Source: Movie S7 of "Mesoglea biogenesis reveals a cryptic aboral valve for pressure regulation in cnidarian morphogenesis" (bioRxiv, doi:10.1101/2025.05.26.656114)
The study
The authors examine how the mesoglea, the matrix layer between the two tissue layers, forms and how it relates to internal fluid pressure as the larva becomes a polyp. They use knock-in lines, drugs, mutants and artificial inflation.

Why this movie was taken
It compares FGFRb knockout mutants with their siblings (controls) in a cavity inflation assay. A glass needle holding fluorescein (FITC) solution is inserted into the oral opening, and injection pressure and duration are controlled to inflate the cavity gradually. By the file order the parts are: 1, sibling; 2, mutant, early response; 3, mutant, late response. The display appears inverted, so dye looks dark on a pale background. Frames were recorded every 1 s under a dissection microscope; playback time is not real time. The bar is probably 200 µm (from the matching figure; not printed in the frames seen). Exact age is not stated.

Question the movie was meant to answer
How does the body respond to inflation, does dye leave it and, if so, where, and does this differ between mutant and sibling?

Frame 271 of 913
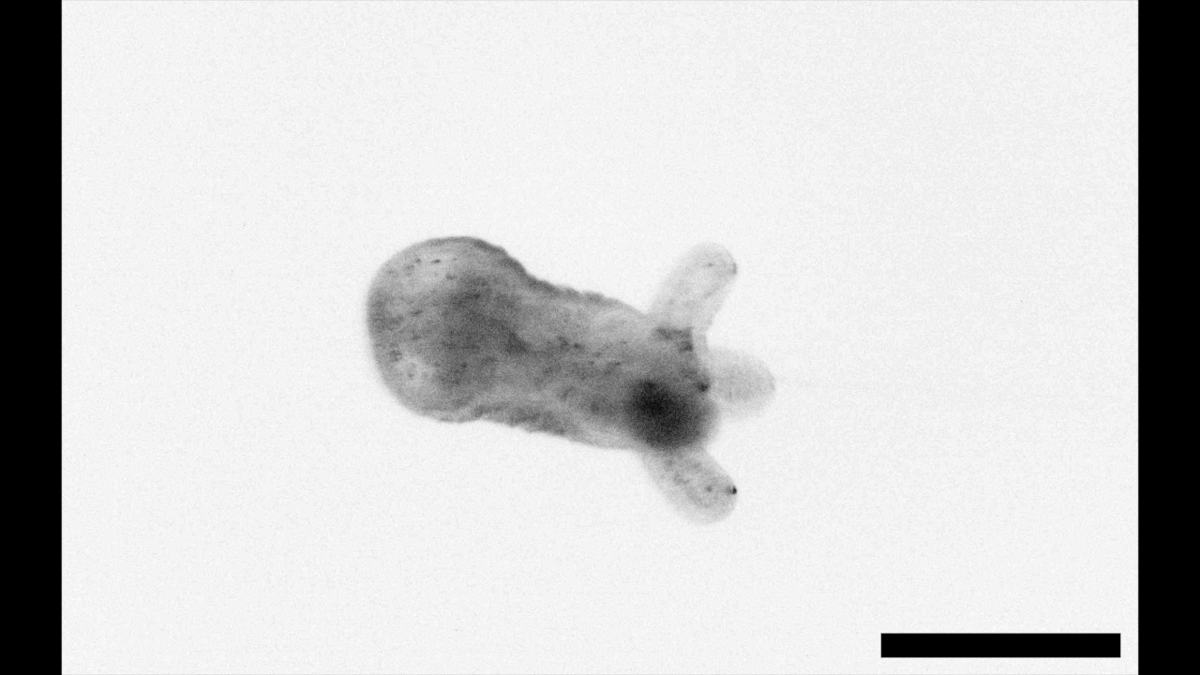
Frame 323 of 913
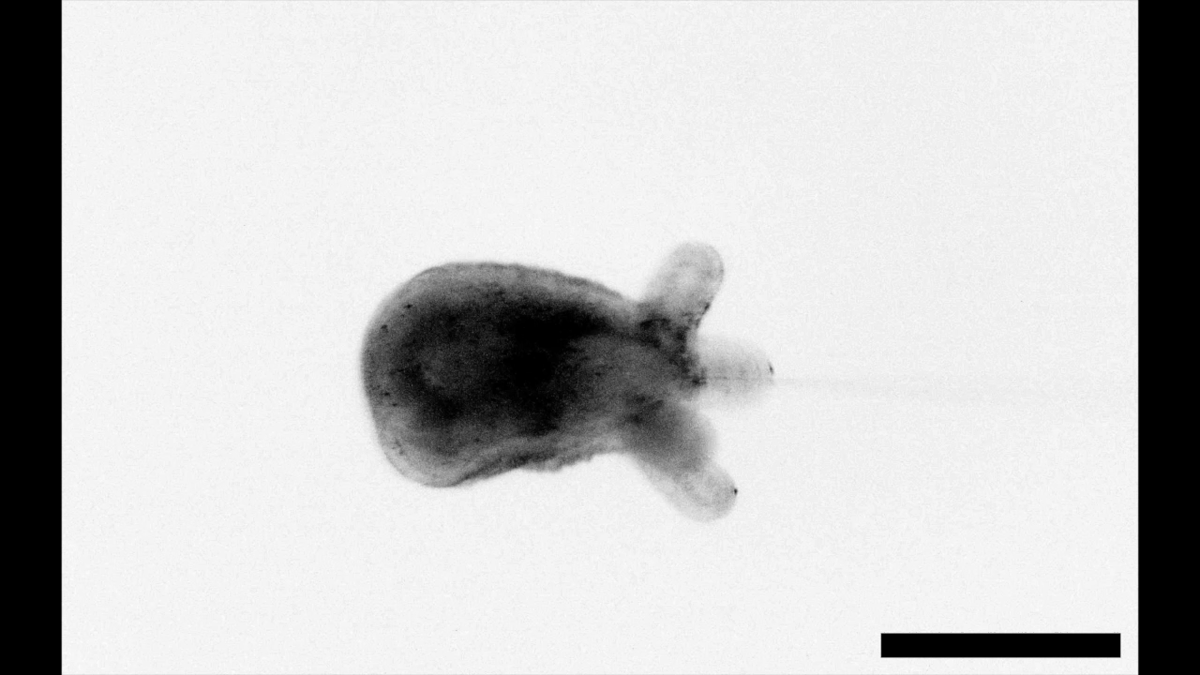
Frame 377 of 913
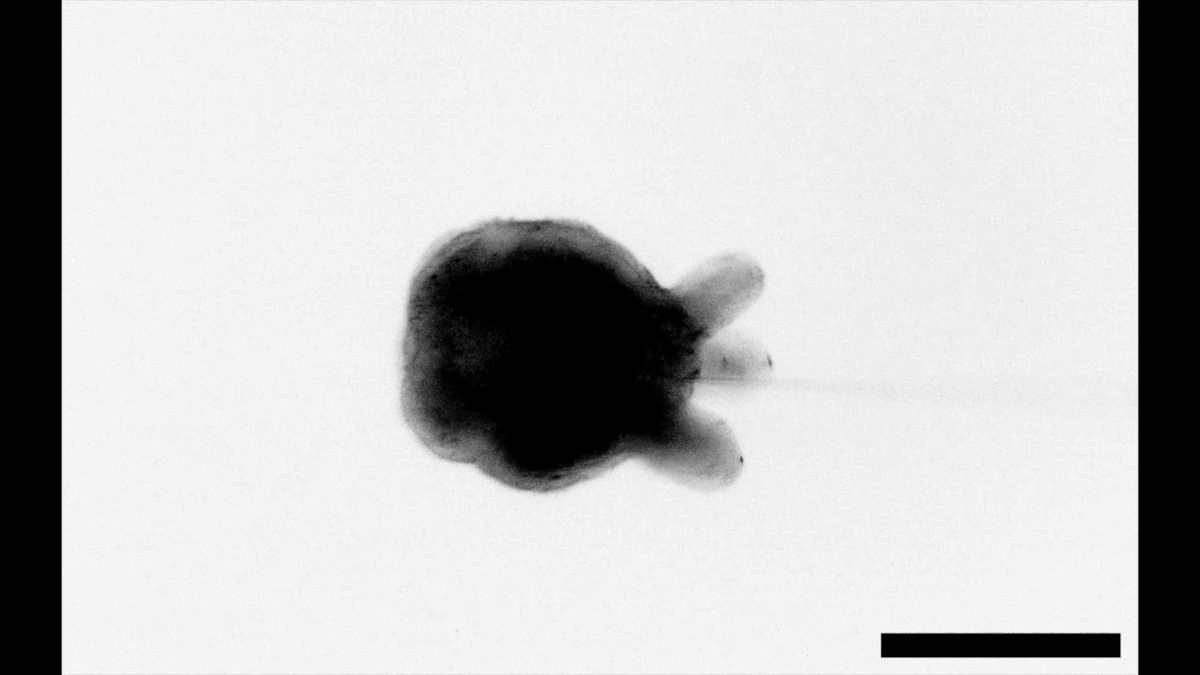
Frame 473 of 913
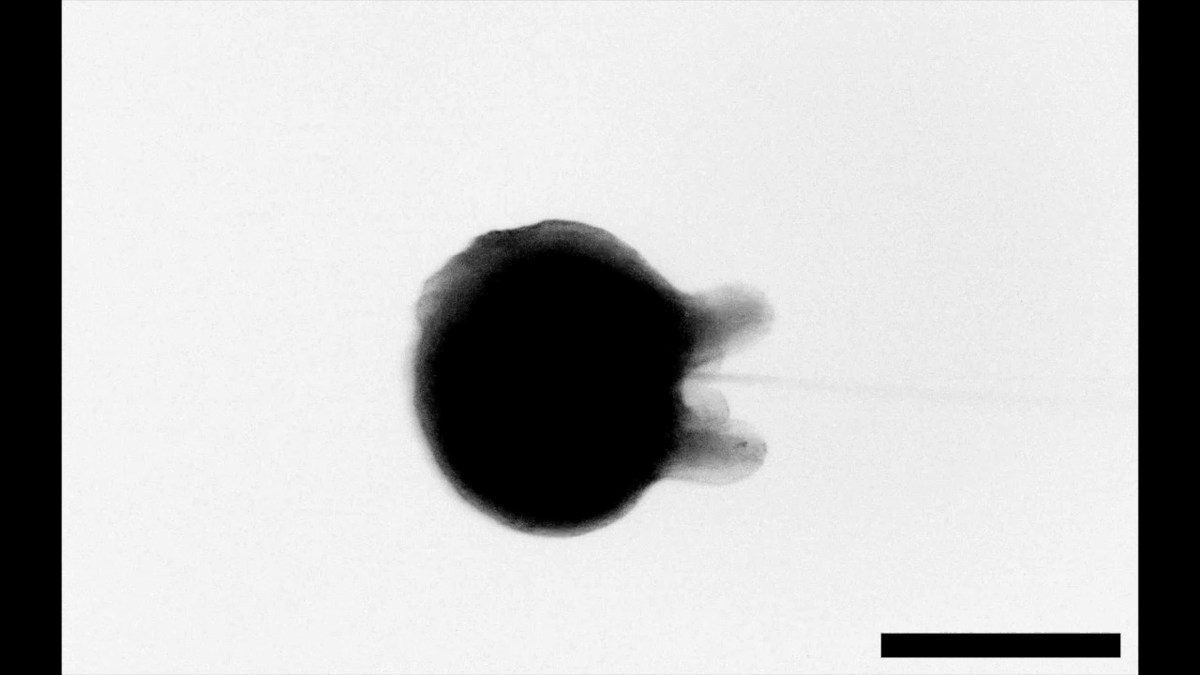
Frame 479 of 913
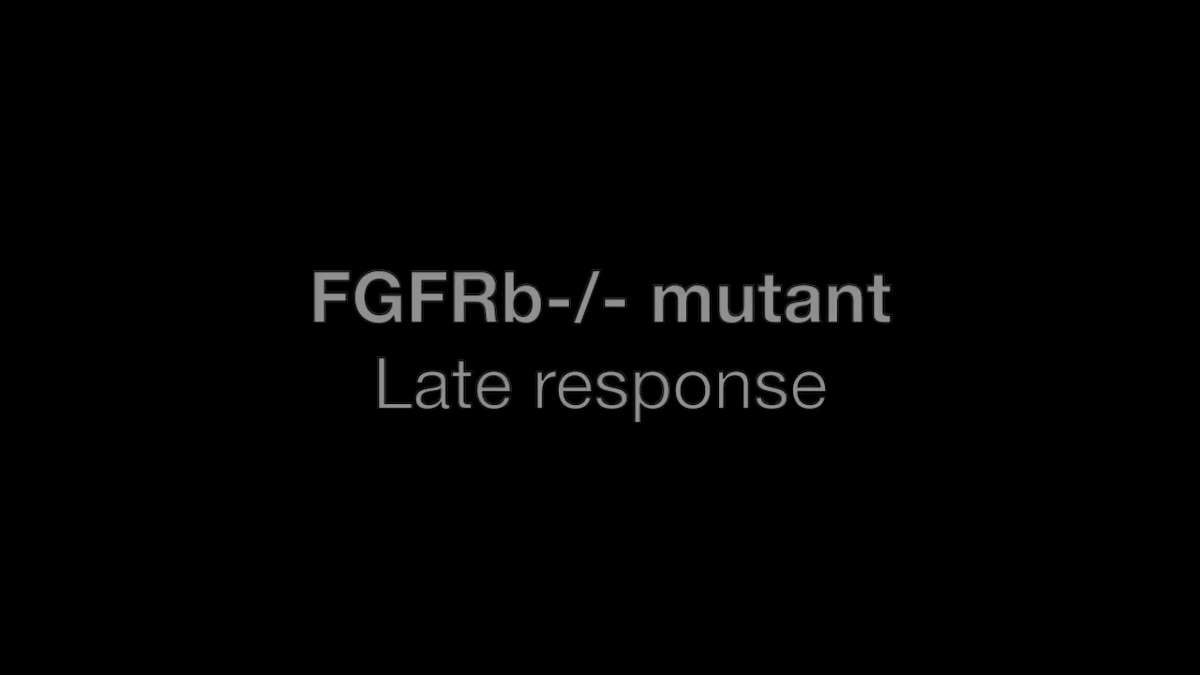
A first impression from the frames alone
The FGFRb mutant passes the sibling's relative venting volume without aboral release. Seen: the mutant becomes a near-sphere by 473 and a broad sac of about 315 by 325 µm by the end (if the bar is 200 µm), with no aboral plume. Inference: from outlines, and if both mutant records show one animal, it reaches several times its starting volume, whereas the sibling vented at roughly two and a half times. At equal pressure a broader pole carries more wall tension (Laplace), so lack of release suggests an absent, closed or much more resistant outlet. A more compliant wall held at lower pressure remains possible.

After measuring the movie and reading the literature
Mutant anemone overfills, then leaks by mouth
One sea anemone polyp lacking the FGFRb gene swelled to more than four times its starting volume and then leaked dye from the mouth, while one sibling leaked from the opposite end at about two and a half times, a difference in leak site that the authors already report as a failed pressure valve.

A Nematostella polyp is a water-filled bag. When dye is pumped in through the mouth, the sibling in this movie lengthens and then shoots a round plume from the pole opposite the mouth. The FGFRb mutant rounds up, keeps swelling and shows nothing at that pole. The first reader took this as a sign of a missing or much stiffer outlet.

First, what speaks against that inference. It needs pressure at opening, and none is recorded. It also needs normal animals to vent at a lower relative volume, and that test came out mixed. Of four untreated animals in Movie S6, two vent aborally: a primary polyp at about 2.7-3.4 times its starting volume and a late-transition animal at 3.5-4.5 times. Two leak by mouth, at about 2.3-2.6 and 1.4 times. Fold-volume alone therefore does not separate mutant from normal.

The observation itself holds, in one mutant and one sibling. Counting its faint aboral lobe, the sibling vents at 2.3-2.6 times. The mutant is only 1.9-2.4 times at frame 473, so it does not pass the sibling in the early record. After an unexplained cut it starts at about 3 times, reaches 4.3-4.8 times by frame 831, when a plume from the mouth is becoming plain, and ends at 4.5-5.0 times, near 20 nL. Neither a box nor a ring around the aboral half darkens, whereas the sibling's box jumps within four file frames. The reader left out the mutant's oral leak.

The stronger evidence is the authors'. Aboral leakage occurred in 1 of 9 mutants and 7 of 9 siblings. One mutant and two siblings thus break the pattern. The text says mutants needed significantly higher pressure, and the figures show loss of the thinned collagen IV patch and the active muscle ring. Figure 5C shows the same stages as this movie, including the swollen mutant and its oral plume. The journal version repeats the claim. Figure 3A plots body volume only for growing or drug-treated animals, and the supplement's text adds no inflation data. No pressure values appear in what I read.

My conclusion is that the mutant probably lacks a working aboral valve and overfills until the mouth gives way (about 0.75). Seen: the release site and the overfilling in one animal. Untested here: the cause, the pressure and the wall tension. A softer wall may add to the swelling. What is left as new is a measured fold-volume and a caution about using it; the biology is already in the source.

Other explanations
1. More compliant wall at lower pressure (about 0.1 as sole cause). For: the mutant rounds up instead of lengthening, its musculature is described as disorganized, and volume is not pressure. Against: the authors state that mutants need higher pressure, without numbers.
2. Normal variation by stage or resting contraction (about 0.2 for the volume difference alone). For: 4 untreated animals span about 1.4-4.5x at release; the sibling's 2.5x becomes 3.9x with another baseline. Against: does not explain the release-site split of 1/9 versus 7/9.
3. Different needle seal, flow rate or time under load. For: the mutant is shown in two separated records with plateaus, and no matched injection record is published. Against: a poor oral seal would leak early, yet dye stayed in.
4. Aboral plume hidden by display or saturation: rejected for a plume like the sibling's. A very slow or out-of-plane leak is not excluded.
5. Two different animals in parts 2 and 3: unlikely; tentacle layout matches by eye and Fig. 5C puts both in one mutant column, but this is not stated.

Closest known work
PMC13089338 (opened by keyword passages): journal version of the same study (Sci Adv 2026). Same: mutants leak by mouth with one exception, 1/9 versus 7/9, 'substantially higher internal pressure', loss of valve. Differs: no fold-volume comparison or pressure values in the passages read. What is left as new: only the measured fold-volumes, in one mutant and one sibling.
PMC8664257 (Hydra inflation cycles; seen in a check, not opened): osmotic inflation in another cnidarian, a lead only.
PMC12549020 (Nematostella matrisome; seen in checks, not opened): mesoglea composition, a lead only.

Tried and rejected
High-threshold outlines of the resting sibling missed its faint lobe and exaggerated its inflation; replaced by low thresholds. Low thresholds late in inflation pick up glow and were discarded there. Mutant volumes contaminated by the oral plume (after about frame 849) were replaced by a fixed oral cut. Two scripts gave no usable output (13, 14). Relative volume as a venting threshold was tested on Movie S6 and rejected. The Laplace argument could not be used: no pressure. Five literature searches found no independent prior report.

